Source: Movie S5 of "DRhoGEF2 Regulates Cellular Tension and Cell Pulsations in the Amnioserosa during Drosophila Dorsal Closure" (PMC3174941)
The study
The authors lower or raise the activity of DRhoGEF2, an upstream regulator of Rho signalling, in Drosophila embryos. They examine the amnioserosa, the single layer of polygonal cells that covers the dorsal region of the embryo before dorsal closure, using live imaging, antibody staining and laser hole-drilling.

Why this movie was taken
It is one of three films of germ-band retraction, the stage before dorsal closure; the other two show wild type and DRhoGEF2 overexpression. This embryo is a DRhoGEF2 maternal mutant (allele l(2)04291): its mother's germline was mutant and the father supplied a normal copy, so DRhoGEF2 function is reduced. It expresses Ubi-DECadherin-GFP (E-cadherin-GFP), used to mark cell outlines. Single greyscale panel, time-lapse confocal microscopy, one frame every 10 min, clock printed from 0 to 500 min. Scale and embryo orientation are not stated, and the paper does not identify the bright spots in the early frames.

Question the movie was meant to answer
How do germ-band retraction and the size and shape of amnioserosa cells look over time in an embryo with reduced DRhoGEF2?

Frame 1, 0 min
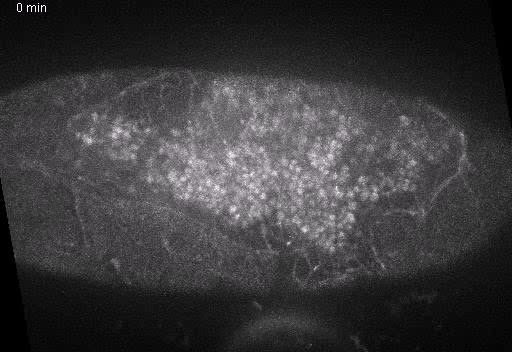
This embryo is about to be tested for whether it can pull its folded body straight when Rho signalling is weak. In wild type, the extended germ band lies curled over the back, with its tail end near the head, and the amnioserosa, a single sheet of squamous cells, drapes over it. During retraction the germ band uncurls, and the amnioserosa cells, joined to it and to each other by E-cadherin junctions, change from long and thin to roughly polygonal while the sheet comes to cover the dorsal side and the yolk. DRhoGEF2 activates Rho1, which drives myosin II contraction of the cell cortex. With maternal DRhoGEF2 reduced, the cells may generate less tension, so retraction, cell size and cell shape could all change.

The germ band has probably already retracted a long way when the film starts. In the study's wild-type film the extended germ band covers the mid-back; here no epidermis covers it. Instead a broad field of small round bodies fills the middle, and at one end a curved E-cadherin border forks between smooth epidermal lobes, much as it does around the wild-type tail late in retraction. The round bodies are probably autofluorescent yolk granules seen through a thin covering, though vesicles or cell debris cannot be excluded. A few faint outlines near the dorsal edge are probably amnioserosa cells, but no continuous mesh can be traced, which could reflect focal depth or weak signal as well as abnormal junctions.

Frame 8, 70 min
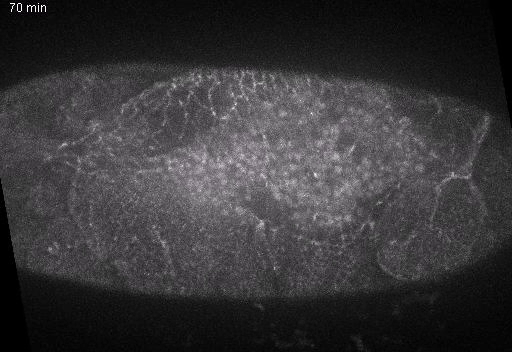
The mutant's tail epidermis is still retracting, but slowly. The fork in the E-cadherin border around the tail lobes moves dorsally by about a tenth of the embryo's width, and about half as far tailward, in 70 min, while the head-side flank furrow barely shifts. The flank border of the amnioserosa rises by a similar amount. Slow rolling could add to the dorsal movement, but it would not carry the fork tailward.

The epithelium over the yolk becomes traceable as E-cadherin junctions emerge, but little of the mutant's sheet is yet continuous. Fine arcs along the dorsal edge sharpen by about 40 min into scalloped outlines, probably amnioserosa cells. One large U-shaped outline, probably an unusually big cell, persists to 70 min while smaller outlines join it. The borders look beaded, which could mean patchy or slack junctions under low Rho-driven tension, though weak signal would look similar.

Meanwhile the granule field dims gradually and recedes from the flank and one end, while the granules themselves stay recognisable. This fits yolk being covered by tissue, or the surface rising into focus, which would also brighten the junctions; bleaching may add to the dimming.

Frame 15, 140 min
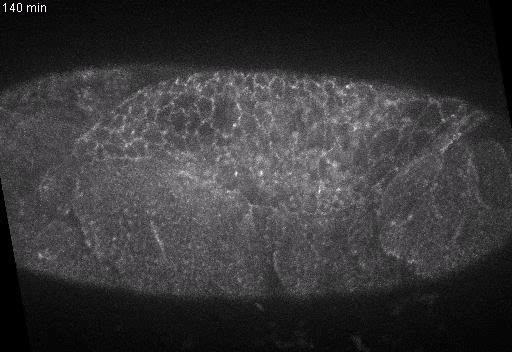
The mutant's amnioserosa is now assembling into a recognisable sheet, so reduced DRhoGEF2 has not prevented its cells from forming joined E-cadherin borders. From about 90 to 120 min the cells near the dorsal edge look long and narrow; by 140 min many, especially toward the tapered head end, are closed, roughly polygonal outlines. One cell stays several times larger than its neighbours throughout, so sizes are uneven from the start. The rounding fits the shortening of amnioserosa cells known from wild-type retraction, although a better-focused surface would also make outlines more complete. It weakens my earlier suggestion that beaded borders meant defective junctions.

At the tail, the fork climbs dorsally by roughly another tenth of the embryo's width by 130 min and, between 80 and 120 min, resolves into a long, nearly straight oblique boundary. Larger amnioserosa cells become visible beside it as the granules fade there. The flank border keeps rising too, while the head-side furrows hardly move. The epidermis is therefore still being carried around the sheet as retraction finishes, though some of the rise could be rolling. The sheet may be drawn taut against the tail epidermis, but outlines cannot measure tension.

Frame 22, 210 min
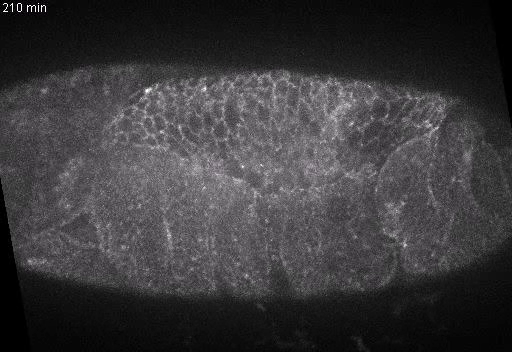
The mutant's amnioserosa is now a connected sheet over most of the dorsal side and is becoming more compact. Its two pointed ends draw inward along the embryo, and its lower edge against the flank epidermis, ragged and granular at 140 min, becomes a nearly continuous E-cadherin line lying slightly more dorsally. The cells are unevenly shaped: many are small polygons, some mid-dorsal cells are taller across the body axis, and those at the tail end stay narrow and crowded near the tip. Reduced DRhoGEF2 therefore still permits extensive cell rearrangement or reshaping. Wild-type cells in the companion film are also uneven at the end of retraction, so unevenness alone is not a defect.

From about 170 min, E-cadherin brightens in a patch on the lateral tail lobe. Wild type shows a matching pair of patches, one on each side of the tail, so this is probably a posterior spiracle primordium, where cells of the eighth abdominal segment fold inward to make the larval breathing opening. It identifies this end as the tail. From about 160 min, the straight oblique border also bows into the rounded edge of that lobe, so its earlier straightness was transient and weak evidence of a taut sheet. Residual granule haze still obscures the central cells.

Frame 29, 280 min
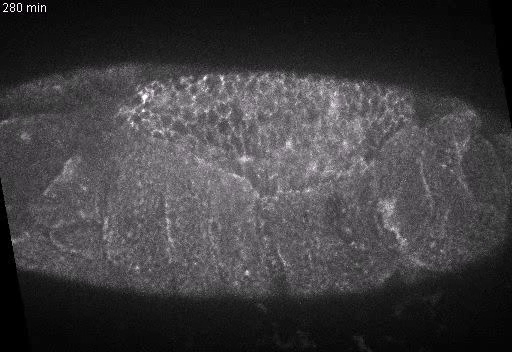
The mutant's amnioserosa is now shortening from its ends. The pointed end beside the tail lobes still reaches out at 240 min, even slightly further than at 210 min, then withdraws quickly and is blunt by 270 min, with smooth epidermis and a sharper notched lobe behind it. The opposite end recedes less, and its cells crowd around strong E-cadherin signal, as expected if junctions are packed into less surface. The flank border stays almost fixed at its V-shaped kink, so the exposed sheet shrinks mainly along the body.

This could be the end of retraction passing into early dorsal closure, with cells contracting or tucking under the epidermis. Tail lobes folding over the tip, or the embryo rolling, remain possible, and no seam is visible.

The larger cells near the tail lobes give way to finer, speckled outlines. They may have narrowed, but poor focus or vesicles would look similar, so I cannot claim abnormal shrinkage. A new fold appears at the probable head end.

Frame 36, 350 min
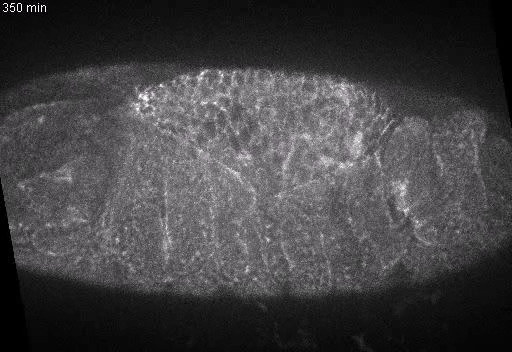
The mutant's germ band probably still creeps tailward while its amnioserosa keeps shortening. The tail lobes, their grooves and the probable spiracle patch drift away from the head, and dorsally as well, each by about 6% of the embryo's width, whereas the head-side flank furrow barely moves. The sheet's tail tip continues to recede, so the large lobe is not simply advancing over it, although embryo rolling remains possible. The spiracle patch is still a long, irregular streak. In the study's wild-type film the patch rounds up within about 80 min of appearing, so this organ is shaping slowly here.

Amnioserosa cells against the tail lobe become narrow and aligned with its edge, as expected if they are stretched along it or crowded. The cells at the head end stay packed around strong E-cadherin. More segmental grooves sharpen along the rear flank, so epidermal morphogenesis proceeds with reduced DRhoGEF2.

The flank border does not advance steadily over the sheet, which weakens my suggestion of early dorsal closure. Instead its tail-side half grows fainter, and from about 300 min an upright line stands just dorsal to the kink. That line and the dense patch near the tail lobes could be folds in the sheet or gut seen beneath it. Neither shows that the sheet has torn or become slack.

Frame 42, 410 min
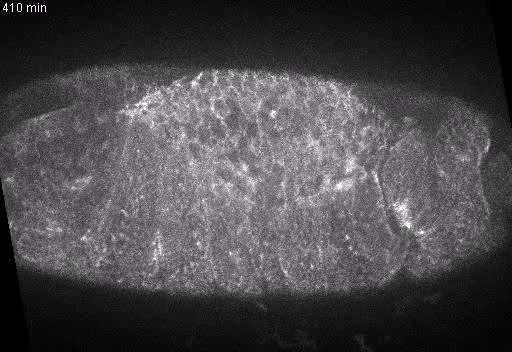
The mutant embryo is probably rolling slightly, so that more of its back faces the objective, while its amnioserosa stays intact and exposed. The tail lobe, the probable spiracle patch on it, the head-side flank furrow and the dense patches in the sheet all shift ventrally together, the tail structures by about 5% of the embryo's width. The sheet's apparent ventral spread is therefore weak evidence that its cells are expanding, and rolling may also explain some earlier changes in the exposed sheet.

The E-cadherin border with the flank loses its sharp kinked line, mostly between 350 and 390 min. The junctions may be tilting out of focus or becoming less straight; the frames cannot separate these. No steady epidermal advance or seam appears, so dorsal closure is still unproven.

The packed head-end cells loosen into an oblique streak after about 390 min, while mid-dorsal cells remain unevenly sized polygons. A compact bright spot, detectable from 380 min, intensifies among them, possibly an extruding cell or a haemocyte beneath. The crevice beside the tail lobe sharpens.

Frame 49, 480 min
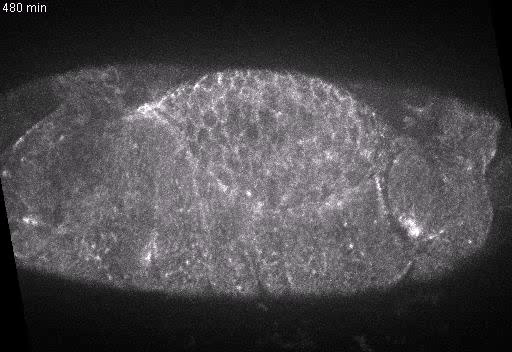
The mutant's amnioserosa now has the compact, domed outline expected around the end of germ-band retraction, which suggests that reduced DRhoGEF2 still permits an organised sheet to form. Its border with the flank, blurred at 410 min, returns from about 430 to 440 min as a smooth E-cadherin curve. Tilt or focus therefore explains the earlier fading better than lasting junction loss. The curve probably marks the epidermal leading edge, and the bright streak at the head end sharpens into a corner, probably the anterior canthus, as in the study's wild-type film when closure begins.

Beside that corner a rounded epidermal shoulder replaces the former straight furrow and covers a little of the sheet, consistent with early closure. Elsewhere the border lies more ventrally, as continued rolling would produce, so overall closure is unproven. On the tail lobe the probable spiracle patch shortens and brightens as it condenses.

Mid-dorsal cells remain polygons of mixed size, while those by the tail lobe stay narrow along its rim. No contraction of the mid-dorsal cells can be shown at this focus. The bright spot keeps its place but flickers, dipping at 440 and 480 min when the surrounding outlines also soften, so these dips are probably focal. No gap or rosette supports extrusion.

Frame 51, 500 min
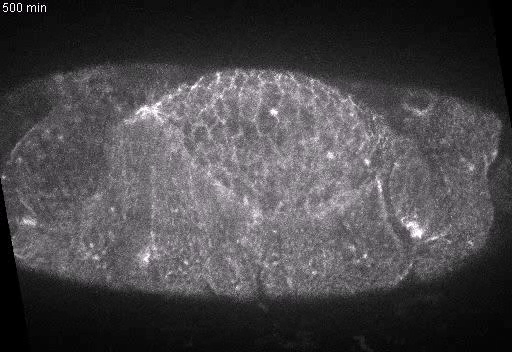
The mutant ends the film with its amnioserosa still a joined, exposed sheet, so reduced DRhoGEF2 has permitted an advanced retracted form, and dorsal closure has not sealed the back. E-cadherin outlines become clearer over the dome by 500 min and confirm cells of mixed size, several taller across the body axis. Twenty minutes of clearer focus cannot show real cell expansion.

The flank border regains its V-shaped kink while its tail-side half blurs into a band, so its smoothness at 480 min was not a lasting change. The epidermis makes no clear advance, and the canthus-like corner stays put. The groove beside the tail lobe stays open without widening measurably, and the probable spiracle patch at its ventral end is now compact, about half its length at 350 min.

The mid-dorsal spot brightens again and two spots toward the tail become compact, with no gap or rosette to establish extrusion. In the study's wild-type film the tail reaches its rear position at about 200 min and the opening is already a narrowed eye by 300 min. This mutant is much slower to reach that stage, but culture temperature is not stated and only one embryo of each kind is shown, so delay is suggested rather than proved.

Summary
The amnioserosa is a thin epithelium joined by E-cadherin junctions. It shares a border with the germ band, so one tissue's movement reshapes the other. DRhoGEF2 activates Rho1, which drives myosin II contraction of the cell cortex, and here its activity is reduced. At 0 min the mid-back is already clear of germ band, so retraction is well advanced; probable yolk granules dominate and few junctions are traceable. Over the first 130 min the tail border climbs dorsally by about a fifth of the embryo's width and slips slightly tailward, and the flank border rises until about 210 min. Between 90 and 140 min, long narrow cells give way to a mesh that is partly polygonal, although improving focus contributes. By 210 min a connected sheet lies over much of the back, bordered by a continuous flank junction and tail lobes, one bearing a probable posterior spiracle primordium. Between 240 and 280 min the sheet's tail-side tip withdraws sharply, and its cells crowd at the head end. From 280 to 350 min the tail lobes creep further tailward. From about 360 min the embryo probably rolls, blurring the border. At 500 min the amnioserosa is a domed, exposed sheet beside grooved epidermis, with a probable anterior canthus. Dorsal closure is not evident.

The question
The movie answers this partly. With reduced DRhoGEF2, the embryo completes most or all of retraction, and its amnioserosa stays joined without a visible tear. The film starts too late to show when retraction began or how fast it first ran. Cells include narrow forms and polygons at 140 min, look small and closely packed over much of the sheet at 280 min, and are mixed in size at 500 min, several taller across the body axis. Wild-type cells in the companion film are also uneven, and noise, tilt and the missing scale prevent a reliable size comparison. Timing differs more clearly. Wild type goes from a forked tail border (160 to 190 min) to a narrowed, eye-shaped opening at 300 min; this embryo has a similar fork at the start, forms a canthus-like corner only by about 440 to 480 min, and has not narrowed its opening by 500 min. This suggests slow late retraction and delayed closure. The overexpression film also retracts slowly, temperature is not stated, and one embryo of each kind cannot show variability.

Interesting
First, amnioserosa cells pack around strong E-cadherin at the head end, which becomes a corner by 480 to 500 min. This is probably a forming canthus, since wild type shows one in the same place, where cells contract or tuck under the epidermis. I am fairly sure of the crowding, but not of its cause. Three-dimensional imaging with a myosin II reporter, plus laser cuts there and mid-sheet, would test it.

Second, a mid-dorsal spot appears from 380 min and stays to 500 min, with brief dips at 440 and 480 min that are probably focal, and two others join it toward the tail. These could be extruding cells, clustered E-cadherin or haemocytes beneath. My confidence in any one is low. Depth stacks with caspase and haemocyte markers would separate them.

Third, an E-cadherin patch on the lateral tail lobe, seen from about 170 min, is probably a posterior spiracle primordium, whose cells invaginate (PMC4521708). It stays a long streak until at least 410 min and is compact only near 500 min, about 330 min after it appears; in wild type it rounds up in about 80 min. Reduced Rho activation might slow this infolding, or the whole embryo may be slow. I am fairly sure of the identity and the delay, less of the cause. A spiracle marker, a Rho1 activity sensor and sibling controls at one temperature would test it.

